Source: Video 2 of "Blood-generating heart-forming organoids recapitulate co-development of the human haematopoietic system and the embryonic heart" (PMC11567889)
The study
The authors grow organoids from human pluripotent stem cell aggregates embedded in a Matrigel droplet. They modify their earlier heart-forming organoid (HFO) protocol, which uses CHIR and IWP2 to modulate WNT signalling, by adding growth factors and cytokines at set times; the modified organoid is called BG-HFO. In front view, an organoid is described as an inner core, a surrounding myocardial layer containing cardiomyocytes, and an outer layer.

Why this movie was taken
It is part of the functional check of the heart tissue. One live BG-HFO was loaded with the calcium-sensitive dye Rhod-4 (shown in grey, brighter when calcium rises), used to make contractions easier to see. It is a single panel, with no drug or comparison condition shown. The line is probably hES3 NKX2.5-eGFP, and the age probably day 10 to 14, but neither is stated for this movie. Frame interval and duration are not given. Scale bar 500 µm.

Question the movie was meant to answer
Does the organoid show calcium signal changes or movement, where, and in what spatial and temporal pattern?

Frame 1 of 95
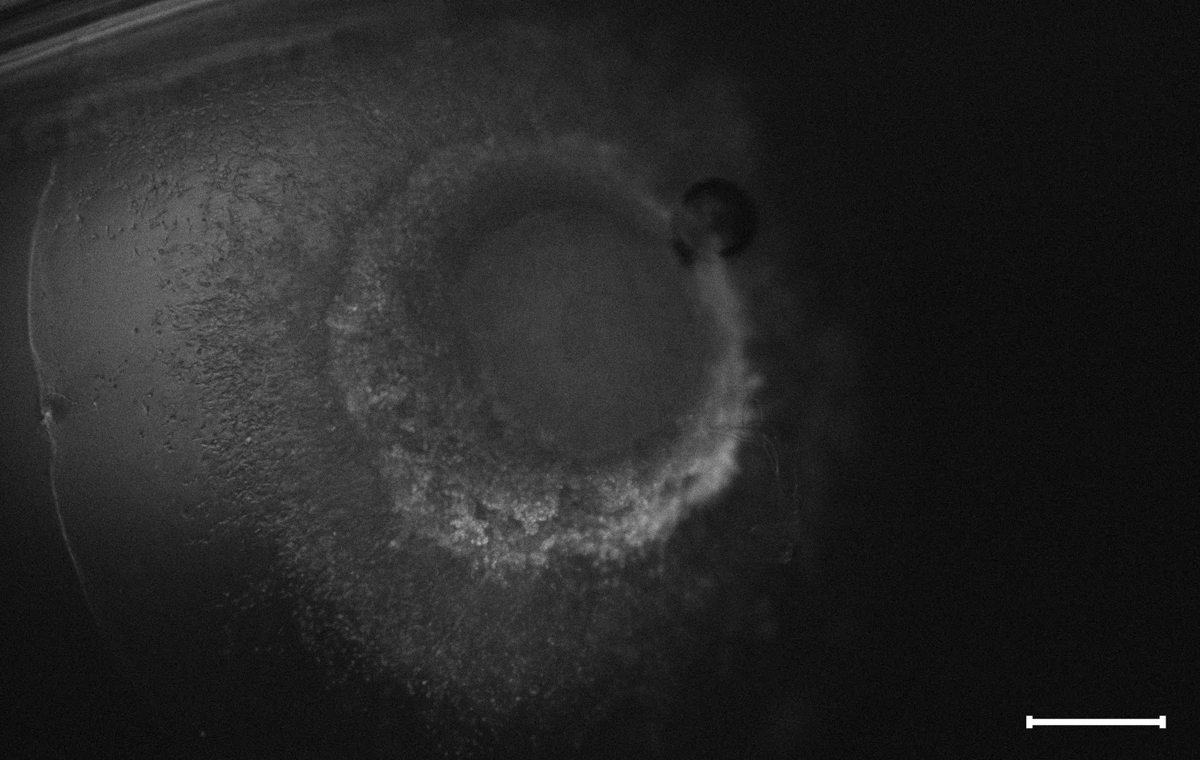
This organoid is a layered, heart-like tissue grown from human pluripotent stem cells, and its ring of myocardium is the part expected to beat. The ring, roughly 1.5 mm across, encloses a smooth, dim inner core, while an outer layer spreads into the Matrigel as scattered cells and radially aligned streaks, suggesting outward migration.

In cardiomyocytes generally, an action potential opens L-type calcium channels, and the entering calcium triggers further release from the sarcoplasmic reticulum through ryanodine receptors. Calcium binds troponin C, myosin pulls on actin, and the cell shortens; SERCA and the sodium-calcium exchanger then clear the calcium so it relaxes. Gap junctions pass the excitation on, so a coupled myocardium fires as a travelling wave or almost in unison. Rhod-4 brightens with each calcium rise, so the movie tests whether the ring does this, and how far the activity reaches.

For now, Rhod-4 is strongest in one arc of the ring, with clustered, granular cells along part of it, and weak in the core. One frame cannot say whether that arc is firing or resting, because dye loading, tissue thickness and focus also set brightness. The brighter arc is therefore only a candidate for active myocardium.

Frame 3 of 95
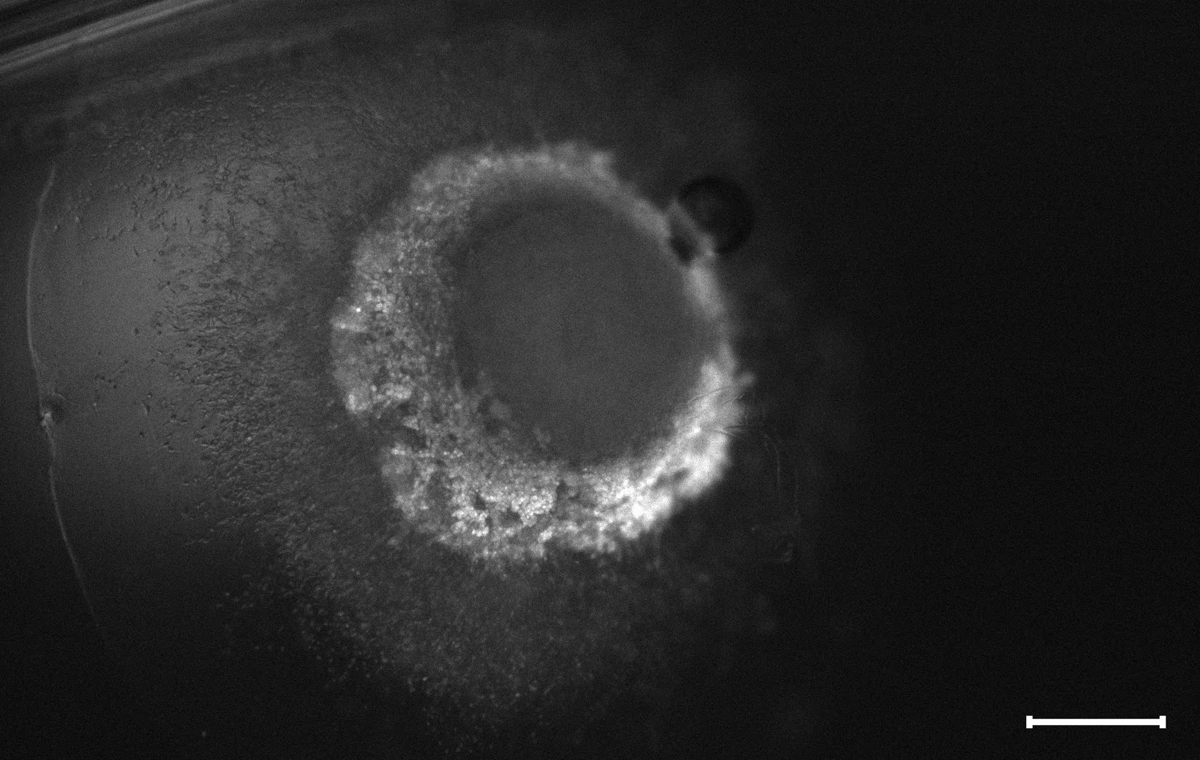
The myocardial ring fires: Rhod-4 rises around nearly its whole circumference within one frame step, then climbs a little further, most strongly in the arc that was already brightest. Cardiomyocytes on the initially dim side light up too, so active myocardium reaches well beyond the arc I had singled out. Such a near-simultaneous rise suggests that gap junctions couple the ring electrically. Any travelling wave is too fast to resolve here, so the starting site remains unknown; that arc could be finishing an earlier transient, or simply hold more dye or tissue.

The ring also shortens: its wall draws inward beside the brightest arc by nearly 40 µm, and the attached round body shifts with it. Calcium binding to troponin C is the likely trigger. Because contraction packs cells together and moves them through focus, it may add to the brightening, but hardly explains so broad a rise. The outer migratory cells do not brighten. The core brightens evenly and in step, but by only about an eighth of the rise in the brightest arc. That is probably light from myocardium above or below it, or scattered by it, so the strong calcium transient lies in the myocardial layer.

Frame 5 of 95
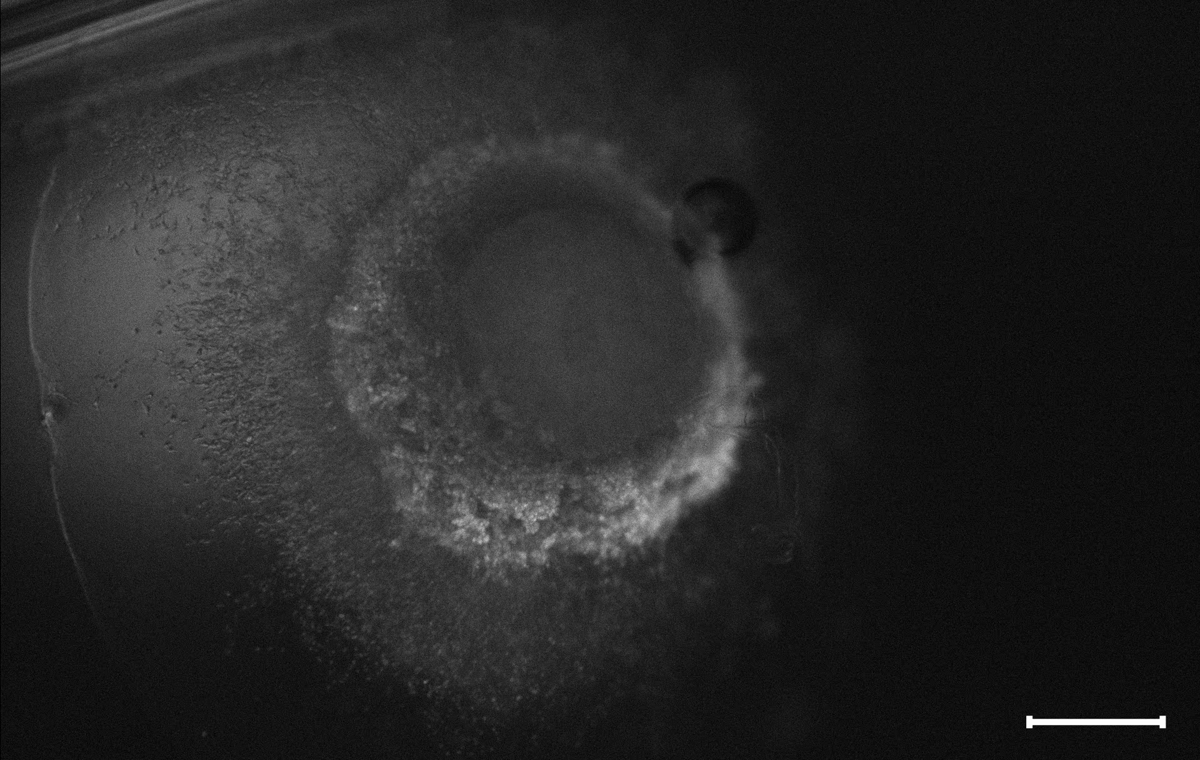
The myocardial ring is now clearing its calcium and relaxing. Rhod-4 falls around the whole circumference in the first step and again in the second, so recovery takes longer than the upstroke, which covered most of its rise in a single step. That asymmetry fits cardiomyocytes, where release channels open quickly while SERCA and the sodium-calcium exchanger, probably the main routes here, pump calcium out more gradually. Bleaching is unlikely, because the outer migratory cells keep their brightness; the core gives back its faint in-step rise.

The wall beside the brightest arc starts back outward in the same step as Rhod-4 starts to fall. By the second step it has lost most of its inward shift, while about two fifths of the local Rhod-4 rise remains. Force therefore seems to fade before calcium is fully cleared, as expected if tension depends steeply on calcium, and a high-affinity dye may exaggerate the tail.

The arcs away from the brightest one lose about half of their rise in the first step, whereas the brightest arc loses only about a quarter. Slower local clearance is therefore a better explanation for its lingering glow than dye or thickness alone.

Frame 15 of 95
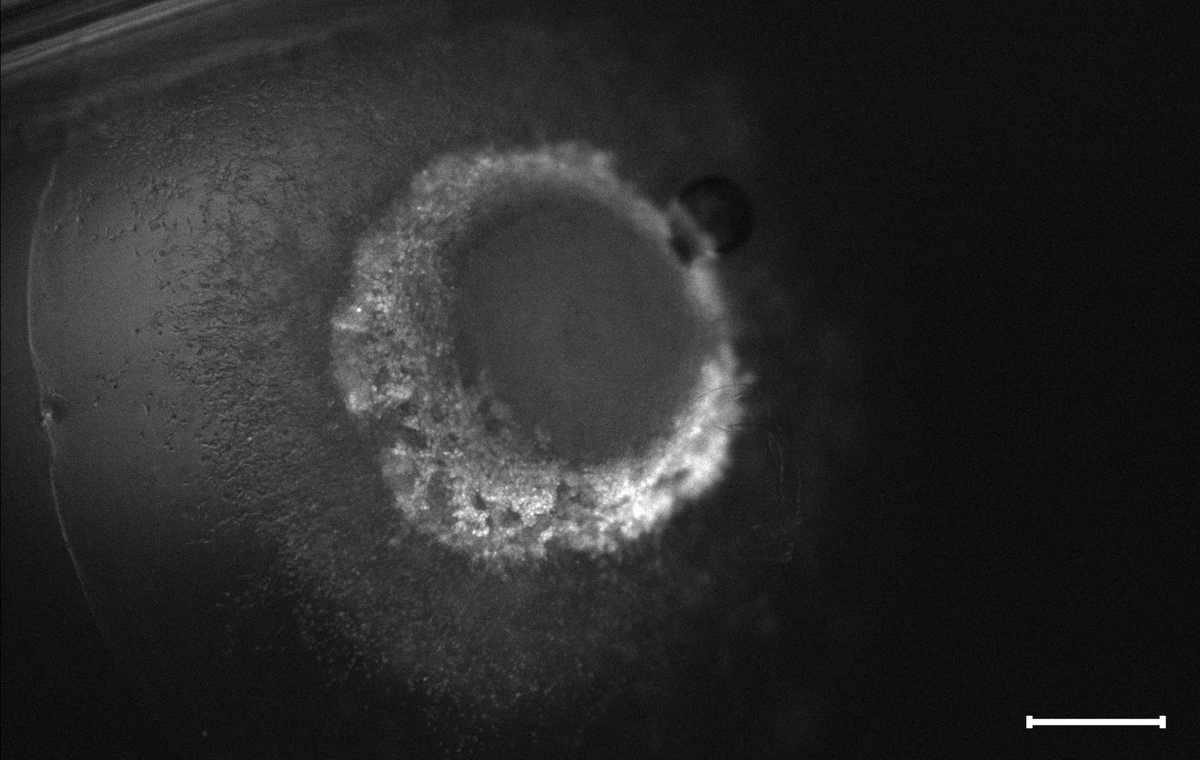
The myocardial ring is beating repeatedly: it finishes clearing calcium, fires and recovers, then fires again, and is now back at high Rhod-4 with its wall pulled inward. The first of these beats comes about seven frames after the opening one and the second about five frames later, though without a frame interval the rate is unknown. No stimulus is described, so the rhythm is probably spontaneous. Stem-cell-derived cardiomyocytes are often automatic, because HCN current and sarcoplasmic reticulum calcium cycling drive depolarisation when inward-rectifier potassium current is weak.

Before the first of these beats, Rhod-4 rises modestly around the ring while the wall is still relaxed, consistent with calcium leading contraction. In proportion to its full rise, the inner margin of the initially dim side gains about twice as much as the brightest arc, so excitation may start there. Both beats then recruit nearly the whole circumference, lighting much the same cell clusters, so the ring probably conducts as one coupled tissue.

The brightest arc keeps its lead between beats, but with rests this short uncleared calcium explains that as well as extra dye or tissue. The core brightens only faintly in step, so its small displacements are probably passive.

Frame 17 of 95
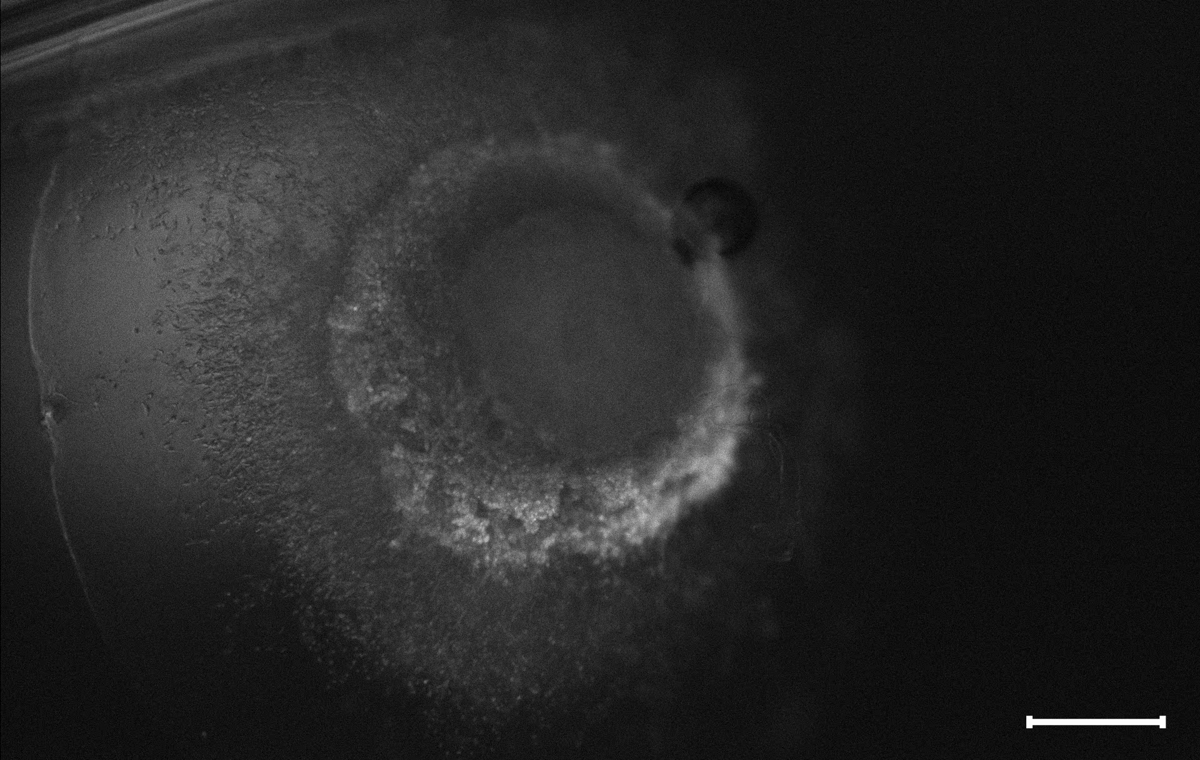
The myocardial ring enters diastole again, with calcium falling and the wall relaxing together. In the first step Rhod-4 drops around the circumference: the arcs away from the brightest one lose nearly half of their rise, while the brightest arc loses about a fifth and its wall gives back a similar share of its inward shift. In the second step that wall is nearly back at rest, although about two fifths of the local calcium signal remains. The large early drop away from the brightest arc, and the signal that outlasts the movement beside it, are hard to explain by tissue shifting through focus. That strengthens the reading of Rhod-4 as a real calcium signal. SERCA and sodium-calcium exchange are probably lowering cytosolic calcium, with cross-bridges detaching as troponin C loses it.

This recovery resembles the first one in extent and order, so the ring's calcium handling looks repeatable from beat to beat. The thinly lit arcs fade almost to the level of the surrounding outer layer, while the brightest arc and its granular clusters keep a clear signal, which again points to slower clearance there. The core probably only yields to the wall; its faint brightening ends along with the ring's.

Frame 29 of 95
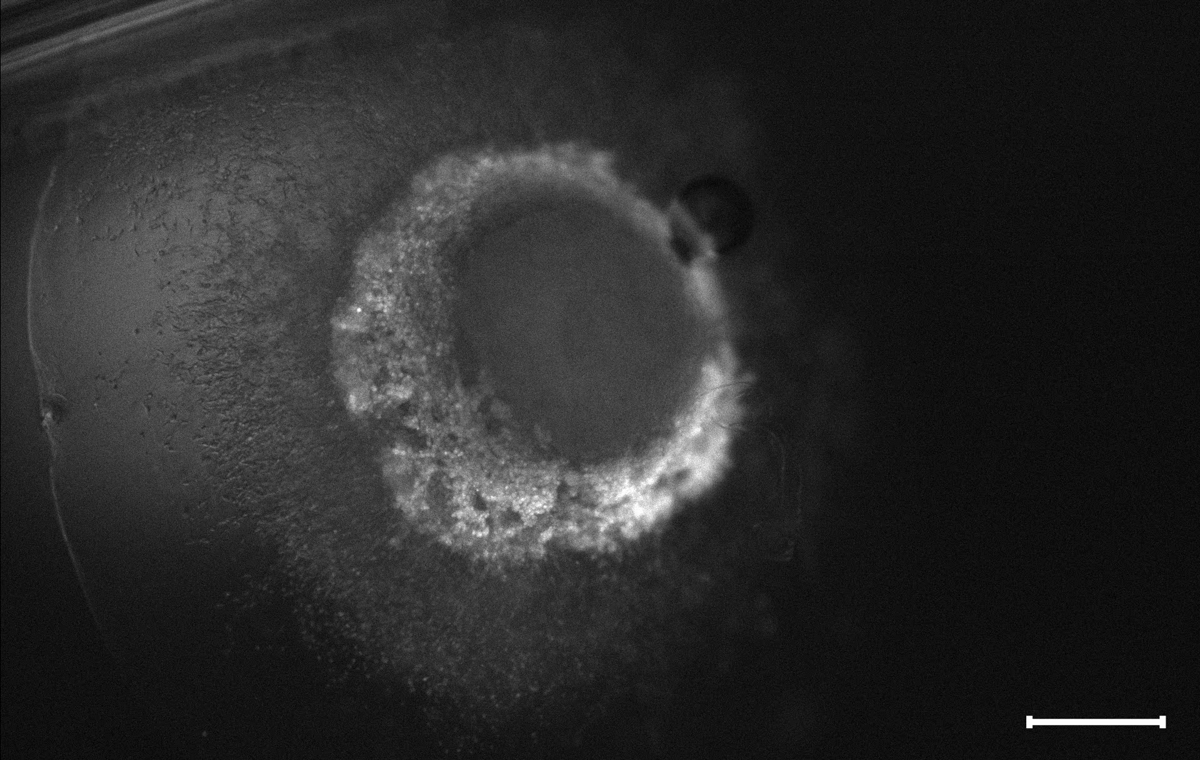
The myocardial ring beats irregularly: it fires once before it has fully recovered, pauses, then fires strongly. The two Rhod-4 rises are about nine frames apart, nearly twice the previous spacing, and the steady fall between them makes a missed beat unlikely. A spontaneous pacemaker probably slowed or skipped, though a beat that failed to conduct into the ring is possible.

The pause lets cardiomyocytes clear calcium more completely. Rhod-4 falls quickly at first, then slowly, until the brightest arc is only modestly above the outer layer and level with much of the rest of the ring. Much of its earlier signal between beats was therefore probably uncleared calcium.

The next beat lights nearly the whole ring and draws the wall in about as far as the beat before the pause, and neither peak is clearly higher. The extra rest therefore brings no visible gain in calcium release, which suggests that sarcoplasmic reticulum stores and ryanodine receptors already recover within the shorter gaps. Dye near its ceiling could hide a small difference.

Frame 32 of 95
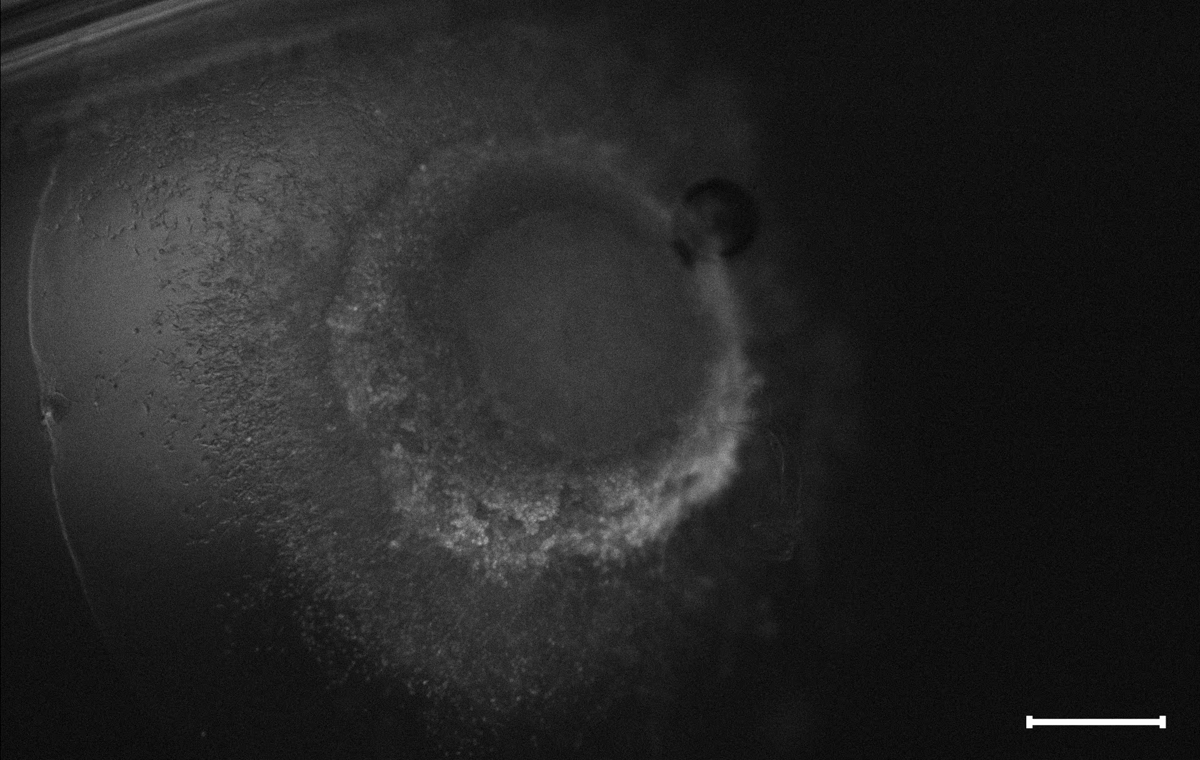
The myocardial ring recovers from its post-pause beat, but its sectors do not clear calcium in step. In the first step Rhod-4 falls clearly along the arcs away from the brightest one, while that arc stays near its peak; it dims mainly over the next two steps. By then the arc on the far side of the attached round body has nearly faded into the outer layer, while the wall between that body and the brightest arc still glows.

Cardiomyocytes in the lagging sector may fire slightly later, have longer action potentials or remove calcium more slowly. Thicker tissue and dye near saturation could also prolong its signal. The same order appeared after the earlier beats, so the long rest did not create it.

The wall beside the brightest arc barely moves at first, then relaxes outward mainly in the second step as its calcium falls, letting the core re-expand passively. It is then close to its resting position although a good part of the local Rhod-4 rise remains, so contraction ends before calcium is fully cleared.

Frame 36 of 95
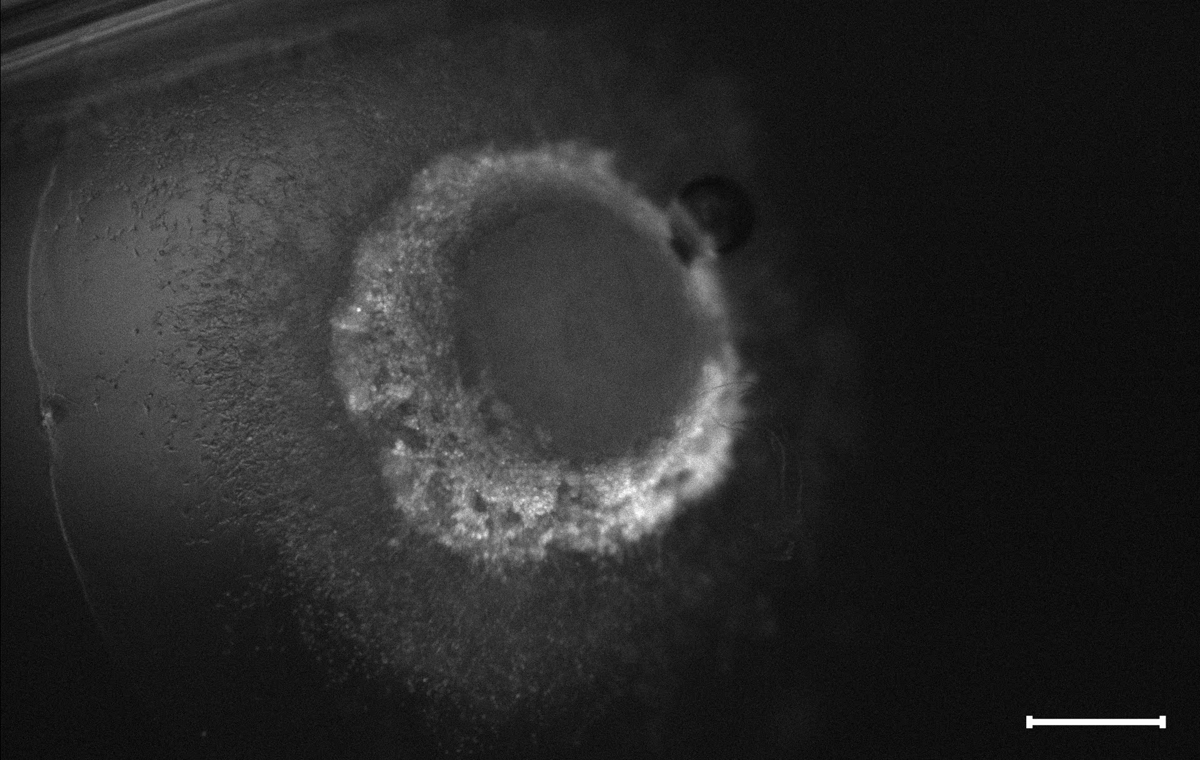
The myocardial ring finishes clearing calcium, then fires again between seven and eight frames after its last beat. That gap falls between the earlier spacings of about five and nine frames, so the rhythm remains irregular, probably because the pacemaker's own timing varies.

Rhod-4 keeps fading for two steps, by smaller amounts, as expected when pumping and exchange slow near resting calcium. Meanwhile one spot at the outer edge of the myocardium, probably a single cell, brightens while its neighbours fade. It may be poorly coupled or not a cardiomyocyte.

Rhod-4 then rises modestly around the ring while the wall is still relaxed, and one step later surges as the wall pulls inward. In proportion, the early rise is again largest along the inner margin of the side opposite the brightest arc and smaller in that arc itself. This repeats the earlier faint rise before a beat, so the frame probably catches the start of an upstroke that begins on that side. A slow pre-beat calcium leak from the sarcoplasmic reticulum is less likely, because signal was falling one step before.

The arc beyond the attached round body, which had faded first, fires strongly too, so its early dimming reflected recovery rather than lost excitability. The core brightens only faintly, in step.

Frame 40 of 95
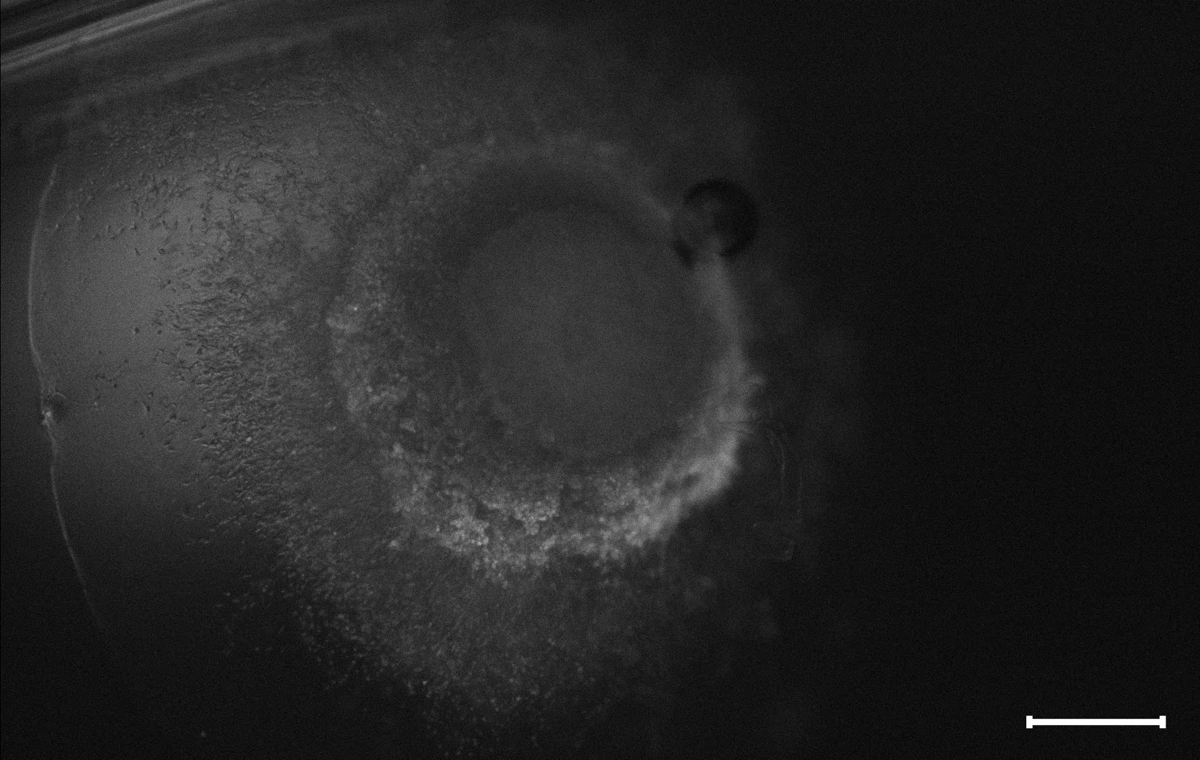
The myocardial ring completes this beat, but its sectors peak and recover on different schedules. Rhod-4 climbs for one more step in the brightest arc while the opposite side already slips a little. The whole ring then clears calcium over three steps, with the arcs away from the brightest one fading soonest, nearly to the level of the outer layer.

The same sector has lagged after each beat, so this looks like a regional property of the tissue. The brightest arc started this beat only about a tenth of a frame later than the opposite side, but passes half-recovery about half a frame later. Slightly late arrival of excitation therefore explains only a small part; a longer action potential, larger release or slower SERCA and sodium-calcium exchange probably prolongs its transient. Because its signal could still rise, dye saturation also looks less likely, though thicker tissue remains possible.

The wall beside that arc loses about half of its inward shift in the first falling step and most of the rest in the next, at least as fast as its calcium signal falls. Contraction thus fades with calcium instead of outlasting it. The core yields passively, its faint in-step glow fading too.

